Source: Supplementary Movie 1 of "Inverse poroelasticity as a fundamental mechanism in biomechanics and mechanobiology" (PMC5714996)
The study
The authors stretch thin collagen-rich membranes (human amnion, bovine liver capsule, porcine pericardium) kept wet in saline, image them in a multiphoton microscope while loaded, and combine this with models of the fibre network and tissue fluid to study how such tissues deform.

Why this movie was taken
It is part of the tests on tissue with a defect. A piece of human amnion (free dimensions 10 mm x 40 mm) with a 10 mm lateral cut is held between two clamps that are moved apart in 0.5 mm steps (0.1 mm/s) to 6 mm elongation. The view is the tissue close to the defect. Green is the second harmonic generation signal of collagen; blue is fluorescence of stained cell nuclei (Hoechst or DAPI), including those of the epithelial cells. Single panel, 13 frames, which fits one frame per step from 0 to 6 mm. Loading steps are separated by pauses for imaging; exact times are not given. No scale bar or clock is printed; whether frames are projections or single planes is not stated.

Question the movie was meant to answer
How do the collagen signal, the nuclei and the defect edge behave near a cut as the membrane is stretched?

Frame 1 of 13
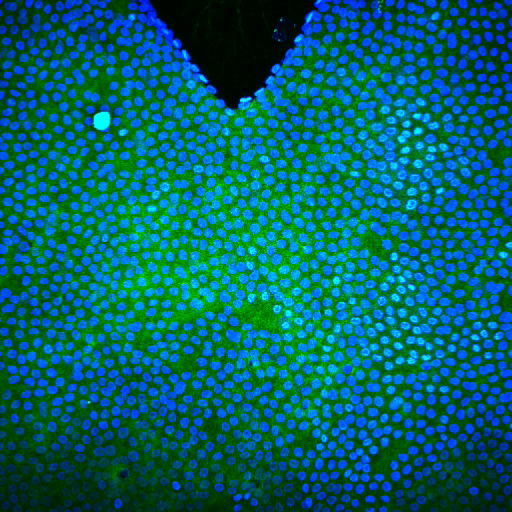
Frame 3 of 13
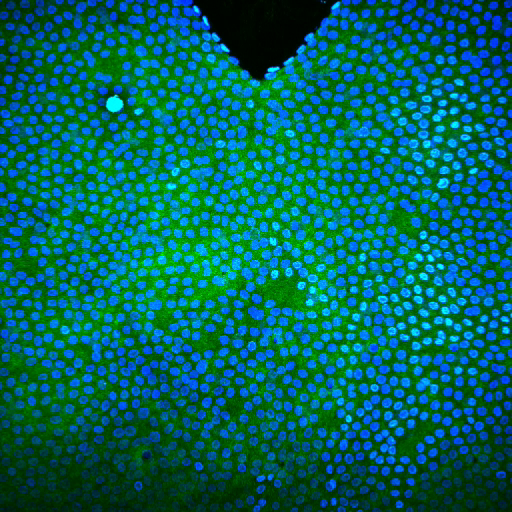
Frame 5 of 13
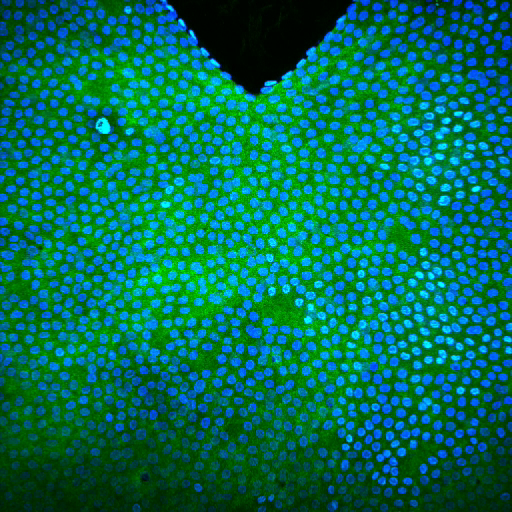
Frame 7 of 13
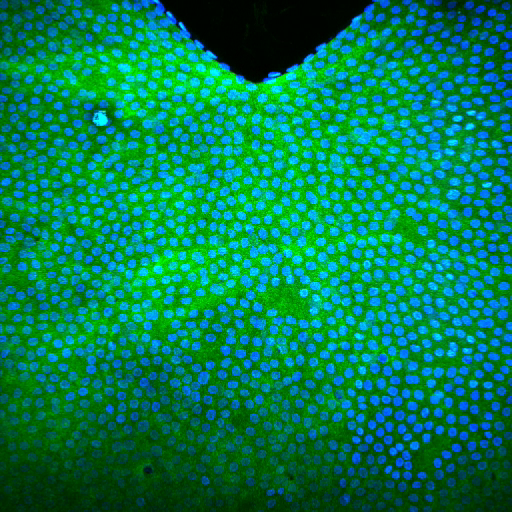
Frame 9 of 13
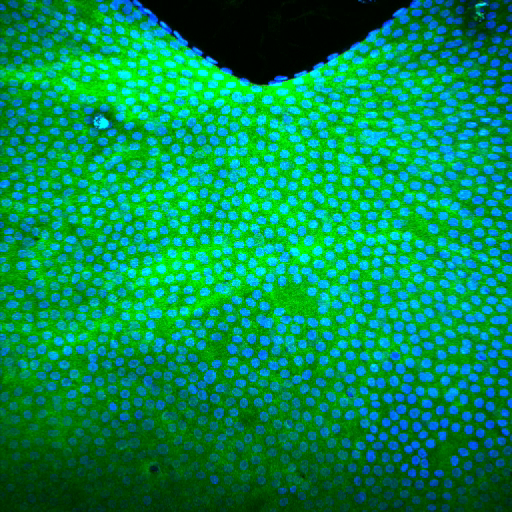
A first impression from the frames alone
Collagen signal organises into separate bands, not a smooth gradient from the tip. Seen: the second harmonic is strong along the margin (clear from about frame 6), weaker between, and strong again in a mid-depth arc that is already faint in frame 1 and stays with the same cells. From about frame 8 part of the arc has a sharp lower border running to the patch. A third, oppositely inclined band appears far ahead by frames 11-13. A single tip concentration would not by itself predict this. Inference: the bands could be pre-existing denser or favourably oriented collagen that carries load in parallel, or ridges and folds made by sideways compression. The pre-existing faint arc favours built-in structure for that band. The late oblique band fits either.

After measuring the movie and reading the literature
Bright collagen bands ahead of a cut
In one stretched human amnion with a cut, the bright collagen arc ahead of the cut grows out of a pattern already in the tissue before stretching and is only slightly sharpened by load, whereas the band along the cut edge gains much more signal where tissue narrows; the cause of the last, far band's brightening is unsettled.

Nothing here can show that the bands carry load: there are no stacks, polarization data or local forces, and only one specimen. What can be asked is whether the bands are real, and which of them exist before stretching.

They are real. I followed cells from the unloaded to the most stretched frame and read collagen signal in tissue coordinates. The arc grows out of a pattern present at zero load. Fine texture in frame 1 predicts frame 10 at r = 0.70 using only pixels between nuclei, 0.69 after removing nuclear brightness, with no shifted control above 0.25; at fixed camera position it is 0.24. The sharp lower border, said to start near frame 8, is already there in 9 of 10 tiles in frame 1.

But it starts as a step, not a finished band. Only 4 of 10 tiles exceed the tip side in frame 1, against 10 of 10 in frame 10, and the frame 1 step alone is only in the top 5% of random lines. Load therefore sharpens the arc, by 2-6% beyond its neighbours, on top of general brightening of about 1.45-fold. I found no sideways squeeze peculiar to it at frame 10, which argues against a fold, though not against one finer than the strain map or below the cells.

The margin gains more: 2.33-fold on the left and 1.67-fold on the right by frame 10. Gain goes with narrowing overall (r -0.64 left, -0.46 all), yet the right side narrows more and gains less, so narrowing is not the whole story. This band matches the load-made reinforcement the authors describe.

The far oblique band brightens from frame 10 with fibres lining up. In frames 9-13 collagen outgains nuclei in only 14 of 47 tiles, which suggests better light or focus. However, in frames 1-9 collagen rose while nuclei dimmed in 47 of 47, so nuclei are a poor light gauge and its cause stays open. The last frames are clipped (14.8%).

The source paper shows much of this without naming it. Figure 4d is the same specimen with the arc; Figure 4e plots a hump at about 150-200 um, matching the movie peaks. A second notch image in Figure 4a appears to have interior streaks too. The text speaks of an edge peak and a drop to far field. The liver-capsule follow-up describes one tip zone in the passages read. What is left is a caution: in this specimen, the published hump is largely inherited structure.

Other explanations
RIDGES OR FOLDS. For: ly falls to 0.80 at the arc by frame 13. Against: precursor at zero load; at frame 10 ly is 1.010 on arc, 0.997 tip side, 1.037 far side, no local dip; strain smoothed over 10 px, so a narrower fold or one below the cell layer could be missed. Arc 7%, late band 10%.
ILLUMINATION, FOCUS OR DEPTH. For: nuclei dim toward the bottom (p90 239 to 121, frame 1); high-passed SHG and nuclear brightness correlate 0.30-0.39. Against for the arc: follows tissue, partial correlation 0.69. Arc 5%; the broad fall-off below it is probably partly optical. Late brightness mainly optical: 50%.
NUCLEAR BLEED-THROUGH into green making a false tissue-fixed pattern. For: nuclei are 3.6% brighter than gaps at frame 1, left side. Against: same r between nuclei. 2%.
LOAD-FORMED ARC, i.e. mainly new fibre alignment. For: ridge contrast and coherence grow. Against: border and texture precede load; excess gain 2-6%. 15%.
PARALLEL LOAD PATHS. No force measure; early SHG against later axial stretch r -0.30, null 95% -0.35 to 0.31. 15%, untested.
DISPLAY CLIPPING. Merges and flattens bands in frames 11-13; cannot explain frame 1. 3% as cause of the arc.

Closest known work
Nearest: PMC5714996 (source, opened): same specimen; margin densification reported, mid-depth hump plotted but undiscussed. Left as new: only that the hump follows a tissue-fixed pattern present at zero load and gains a few percent over its surroundings.
PMC6377632 (opened by passages): same group, notch in liver capsule; tip compaction and alignment, reversible, far-field state by about 100 um; no separate bands in the passages read.
PMC2691583 (opened by passages): stretched collagen gels align and densify with spatial variation; no notch, no native tissue.
PMC5507025 (opened by passages): skin SHG plus strain mapping; strain varies around hair follicles.
PMC11244807 (abstract only): narrow densification bands from compressive instability under cell contraction; here a precursor exists without applied load.

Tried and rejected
Camera-fixed pattern rejected for fine texture. Nuclear bleed-through and nuclear-brightness confound rejected for fine texture. My first statement that the arc simply keeps its contrast was narrowed: tip-side contrast grows from 4 to 10 of 10 tiles. My first statement that the late band is mostly optical was weakened: nuclei fail as a light gauge in frames 1-9, SHG gain > nuclear gain in 47 of 47 tiles. Early intensity as predictor of later stretch: not beyond chance; no planted positive control was run. First straight-line fit mixed two limbs (57% inliers), refitted separately. Areal densification for mid-field brightening: not supported, median 1/J 0.87 while signal rises 1.53-fold at frame 10 on the left side; thickness loss or alignment is possible, unmeasured.

